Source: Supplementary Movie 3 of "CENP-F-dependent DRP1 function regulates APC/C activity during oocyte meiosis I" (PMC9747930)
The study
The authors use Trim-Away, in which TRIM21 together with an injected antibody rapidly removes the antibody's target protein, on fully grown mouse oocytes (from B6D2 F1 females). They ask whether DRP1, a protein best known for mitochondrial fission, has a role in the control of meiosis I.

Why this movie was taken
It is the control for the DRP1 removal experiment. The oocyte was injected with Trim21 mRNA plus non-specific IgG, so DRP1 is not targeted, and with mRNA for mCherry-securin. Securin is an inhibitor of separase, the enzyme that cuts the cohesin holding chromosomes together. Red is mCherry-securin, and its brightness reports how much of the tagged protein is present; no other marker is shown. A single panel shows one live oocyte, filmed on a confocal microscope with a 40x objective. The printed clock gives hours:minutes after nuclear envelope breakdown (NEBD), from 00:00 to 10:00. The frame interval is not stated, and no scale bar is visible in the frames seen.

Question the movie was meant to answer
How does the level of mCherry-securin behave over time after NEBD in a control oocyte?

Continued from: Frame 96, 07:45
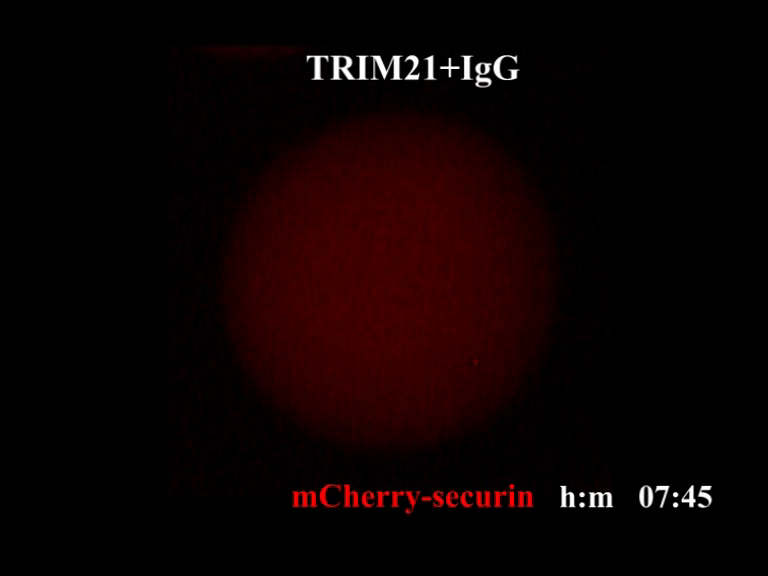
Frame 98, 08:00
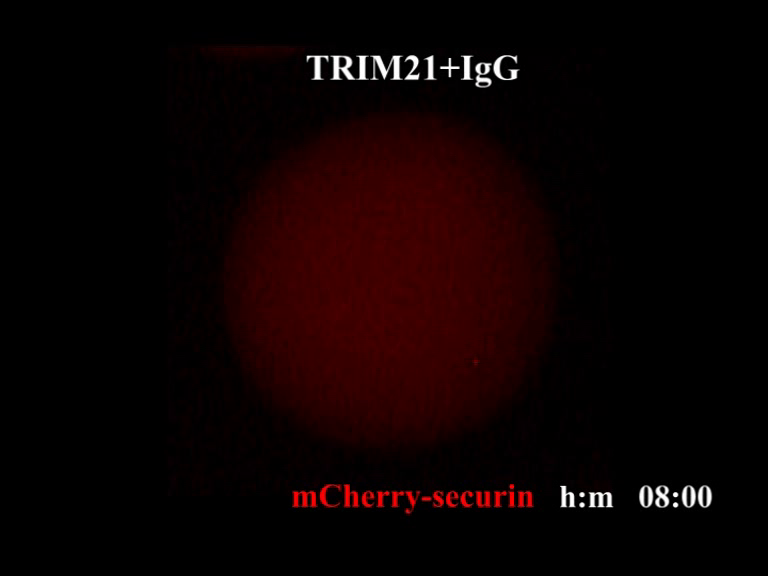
The oocyte cannot be judged to have paused in destroying mCherry-securin: as the clock moves from 07:45 to 08:00 the cytoplasm keeps the same brightness because the same picture of the cell is being repeated. No new moment is shown, so the step is no evidence of a halt in APC/C-Cdc20 activity, nor of better protection for securin bound to separase. It also shows that the clock can advance ahead of the image as well as behind it, so only the average decline over several time points can be trusted.

The last real reading therefore stands: the pool is at just under half of its peak after successive cell-wide losses. The oocyte is round, without a visible polar body, so completed separase release and division have yet to be shown.

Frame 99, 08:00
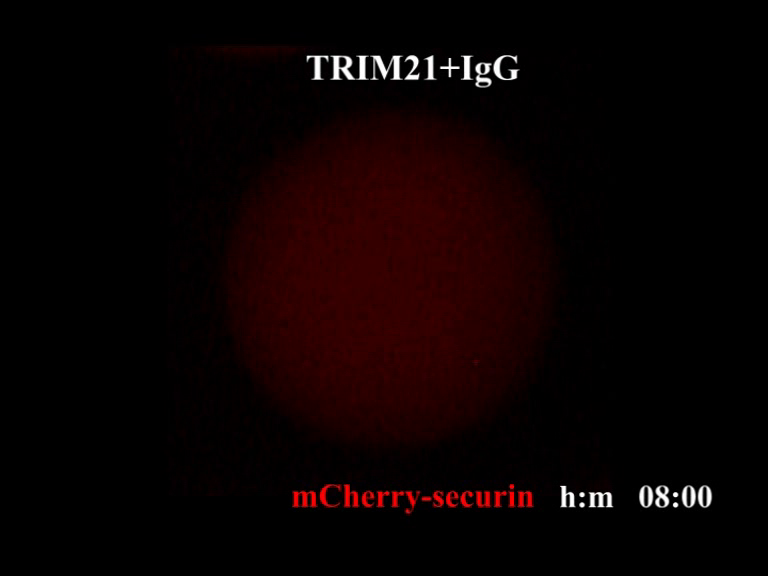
The oocyte is still destroying mCherry-securin, so the apparent halt on reaching 08:00 was probably not a real pause. The cytoplasm now dims by perhaps a sixth by eye, across the whole cell and without a clear change in its size. That is smaller than the earlier drops but beyond the usual flicker and in the same direction. The clock still reads 08:00, which again suggests that image and clock update out of step, so whether proteolysis is slowing cannot be judged from this step.

The continuing fall weakens the idea that the remaining tagged pool had become largely protected by binding separase. APC/C-Cdc20 is probably still sending securin to the proteasome faster than translation replaces it. As the inhibitor runs down, the oocyte should be nearing separase activation, but cohesin cleavage and cyclin B1 loss are not visible. The cell remains round, without a visible polar body.

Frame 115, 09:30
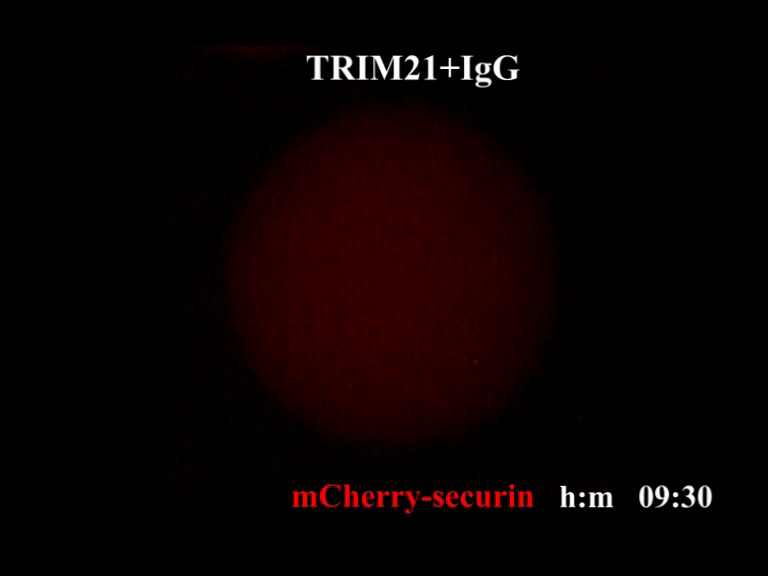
The oocyte has finished its steep mCherry-securin loss and is slowly regaining the protein, so translation of the injected mRNA once more exceeds destruction. The cytoplasm dims by a further seventh or so, mostly by 08:15, to a floor near a third of the peak that lasts to about 08:45. It then brightens by about a tenth by 09:30, in successive cell-wide steps that are small but beyond the flicker. Bleaching would work against this rise.

A floor is expected once APC/C has removed most of the degradable pool; autofluorescence and camera background may also contribute, so the remaining signal need not all be securin. Regain would suit falling APC/C activity as the oocyte leaves meiosis I; other work finds that separase is active only for a short window and is inhibited again until metaphase II arrest ends (PMC12436617). Separase has probably been released, but cohesin cleavage is not visible. The oocyte still looks round; a polar body could lie outside this optical plane or be too dim to see, so the movie has not shown division.

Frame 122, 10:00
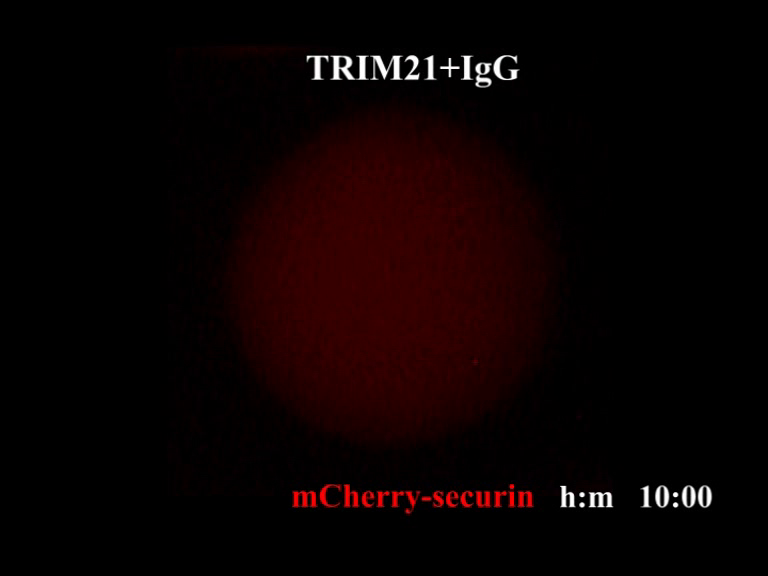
The oocyte ends the movie slowly rebuilding mCherry-securin, with synthesis a little ahead of destruction. From 09:30 to 10:00 the cytoplasm brightens by nearly a tenth across the cell, continuing the gain since about 08:45 and bringing the level to a fifth above the floor. That is still only about 40% of the peak and close to the level at breakdown. Falling APC/C activity after exit from meiosis I is the likely reason, but it is not reported here.

Over ten hours, this control oocyte accumulated securin from within the first hour to a peak at about 06:45, lost two thirds of the signal mostly between 07:15 and 08:15, and then began a slow recovery. That time course fits checkpoint restraint followed by APC/C-Cdc20 activation, and gives the reference for DRP1 removal. The 09:30 statement that separase has probably been released remains an inference from securin loss: cohesin and chromosomes are unlabelled, and no polar body is visible beside the round cell.

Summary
Securin holds separase inactive until APC/C-Cdc20 sends securin to the proteasome, so the mCherry-securin level in this oocyte reflects translation of injected mRNA minus destruction. The level is flat and low for about the first half hour, then rises fairly steadily from about 00:45-01:00 until 06:00, slows, and peaks at about 06:45, roughly 2.4 times as bright as at the start. A fall of about 5% at 07:00 leads into steep, cell-wide loss from 07:15 to about 08:15. The floor, about a third of the peak, lasts to about 08:45; the level then creeps up by a fifth to 10:00, when it is close to where it began. In mouse oocytes generally, this sequence reflects weak net destruction under spindle checkpoint restraint, then APC/C-Cdc20 activation. Here that mechanism is inferred: chromosomes, spindle, cyclin B1 and separase activity are not shown, and no polar body is visible.

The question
The movie answers the question clearly in pattern, and in display brightness rather than amount of protein. In this control oocyte, mCherry-securin rises for about six hours, peaks near 06:45, loses two thirds of its signal by about 08:15-08:45, and recovers slightly by 10:00. Times are good only to about a quarter or half hour, because the pictures of the cell and the printed clock advance out of step. One oocyte cannot show variation, and alone it says nothing about DRP1's role. In the study's companion movie, one oocyte with DRP1 removed turns down earlier, at about 05:15-05:30, and is near its floor by about 07:00; that is again a single cell.

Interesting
Securin rises over about six hours but falls mostly within about one. This asymmetry suggests abrupt APC/C activation rather than a gradual decline in synthesis. A companion oocyte given the same control injection but kept in nocodazole, which keeps the checkpoint active, shows no steep fall: its securin declines only slightly by 12:00. Confidence is fairly high for the shape and moderate for the cause. Proteasome inhibition, or a securin lacking its destruction motifs, should abolish the fall.

After the first half hour the rise is close to steady, so it needs no change in turnover to explain it; declining APC/C-Cdh1 activity, constant translation and mCherry maturation remain possible contributors. Confidence in any one of these is low. Cdh1 depletion, with a co-injected stable fluorescent protein as a translation control, would separate them.

The oocyte starts to regain securin after about 08:45, as would be expected if APC/C activity falls on leaving meiosis I, yet it stays round and shows no polar body. Division may be delayed or have failed, or the polar body may lie outside the optical plane. Other work finds securin enriched on the meiosis I spindle (PMC8358270), but no spindle-shaped enrichment is resolved here, perhaps because of the plane or video quality. Confidence is moderate for the regain and low for its cause. Brightfield z-stacks, labelled chromosomes, a separase sensor and longer filming would help.

